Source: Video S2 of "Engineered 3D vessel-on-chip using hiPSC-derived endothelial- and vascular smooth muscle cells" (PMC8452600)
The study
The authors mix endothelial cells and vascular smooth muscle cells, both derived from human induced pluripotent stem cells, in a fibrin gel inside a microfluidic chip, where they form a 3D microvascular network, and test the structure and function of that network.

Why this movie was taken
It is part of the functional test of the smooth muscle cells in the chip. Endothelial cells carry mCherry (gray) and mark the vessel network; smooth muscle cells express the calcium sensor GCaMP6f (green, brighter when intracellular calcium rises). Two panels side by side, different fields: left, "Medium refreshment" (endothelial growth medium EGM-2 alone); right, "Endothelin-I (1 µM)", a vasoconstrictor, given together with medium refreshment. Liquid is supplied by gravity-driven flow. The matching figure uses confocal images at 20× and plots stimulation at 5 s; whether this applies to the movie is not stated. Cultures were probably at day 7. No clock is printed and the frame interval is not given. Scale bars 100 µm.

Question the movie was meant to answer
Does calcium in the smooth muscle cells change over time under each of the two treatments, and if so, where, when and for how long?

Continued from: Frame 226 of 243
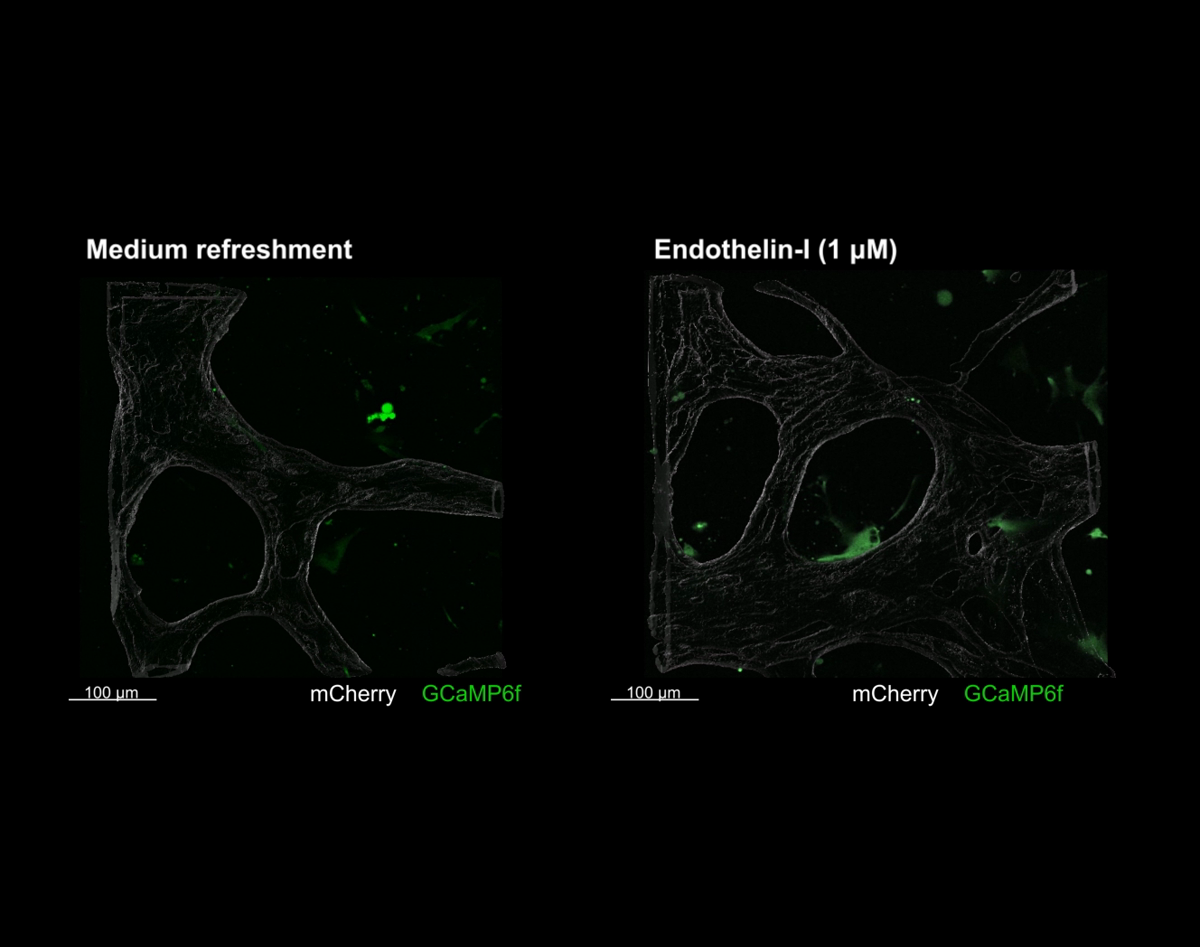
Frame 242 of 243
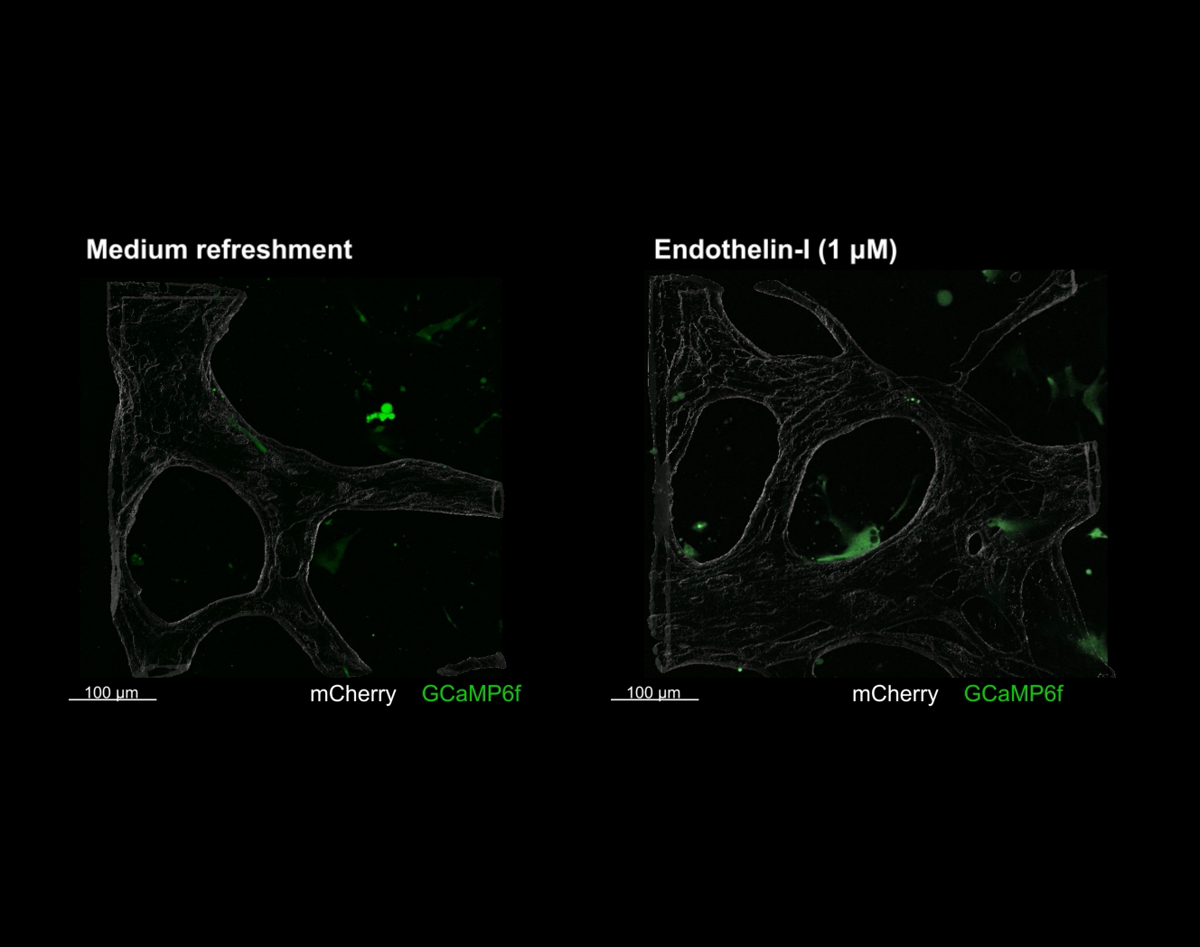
The muscle cell on the medium-field vessel wall fires again, so its silence was a long pause rather than an end to its activity. Calcium rises first at the trunk end, runs along the cell toward the side branch within about six frames, then drains from the trunk, with the side-branch end still bright as the movie stops. The same start and direction in every release strengthen the idea of a fixed initiation site. This pause, about 90 frames between peaks, is the longest so far, after 47 and 70, so the drive or store refilling may be slowing, although this release is no weaker than the one before. A spontaneous trigger probably suffices, though continuing flow could contribute.

In the endothelin field, the vacuolated cell and the cell over the vessel barely change because both are back at their early levels; only the rounded body in the far island stays conspicuously raised. Overall, endothelin accompanies a widespread, nearly synchronous calcium rise that decays cell by cell to baseline, while refreshment accompanies staggered, isolated or repeating transients. One field per treatment and a vessel outline that never changes leave vessel tone untested.

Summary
Endothelial cells form branching vessels around gel islands, with smooth muscle cells scattered on the walls and in the gel. In human pulmonary artery muscle, endothelin receptors act through Gq and IP3, giving a calcium peak of minutes and then a lower, longer phase (PMC3471877).

At frames 4-5 a rounded body in the endothelin field is pushed about 8 µm and the clump in the medium field shifts slightly, probably as liquid arrives. In the endothelin field, outer-edge cells rose at frame 7, the cell over the vessel with them, the sprout cell by 9, wall cells and strands by 10-14, and the vacuolated cell from 17, peaking near 38. Calcium then fell cell by cell: the vacuolated cell was back at its bright baseline by about 100, the sprout cell by about 150 and the cell over the vessel by about 225. One vessel-wall cell fired again around 128 and 214, and a small rounded body in the far island rose from 145 and stayed high.

In the medium field, about ten cells or small bodies rose, most of them starting between 11 and 45. The gel cell fired at 16-17 and faded by 70. The vessel-wall cell peaked at 30, 77, 147 and 237, and was finishing an earlier wave at the start.

The mCherry outline is a still image, so constriction is untested.

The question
Answered for this movie, apart from real time. Calcium changes under both treatments. With endothelin, most visible muscle cells rise within about 20 frames of the disturbance and lose half of the rise by about frames 43-91, most returning near baseline between about 80 and 190 (compare 1, 12, 38, 73, 102, 226). With refreshment, cells rise at scattered times; some recover within 20-50 frames, others more slowly or incompletely, and the vessel-wall cell repeats (17, 30, 44, 77, 120, 147, 237).

The contrast is synchrony and spread, not response against silence. It cannot prove that endothelin caused it: there is one field per treatment, only about four frames of baseline, and refreshment itself may trigger cells. The frame interval is unknown and some frames repeat, so durations cannot be given in seconds. Saturation flattens the peak of the vacuolated and far-island cells, and focus shifts after the disturbance limit comparisons of amplitude.

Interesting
First, the vessel-wall cell in the medium field releases calcium repeatedly, always from the trunk end, with lengthening gaps (47, 70 and 90 frames). It could be a spontaneous pacemaker or respond to flow. I am sure it repeats, but unsure why. Long recordings before and during controlled flow, with store or IP3-receptor blockers, would test this.

Second, response times under endothelin do not simply follow depth: a wall cell beyond the central island fills before the nearer strand, a far-island cell rises before the vacuolated cell, and a small outer-edge cell is late. Receptor number, delivery through vessels or cell state could differ. The order is clear; the explanation is a guess. Co-perfusing a fluorescent tracer, then staining ETA and ETB receptors in the same cells, would separate delivery from sensitivity.

Third, cells recover at different rates, and the late vacuolated cell finishes before several early ones. Endothelin binds ETA almost irreversibly in rat arteries (PMC2879375), so loss of the peptide is an unlikely reason; desensitisation, calcium entry or pump capacity could vary. I am fairly sure of the difference. Calcium-channel block, a GRK2 inhibitor and a second endothelin dose would help. The rounded body that rises late and never recovers may be dying, which a viability dye would show.

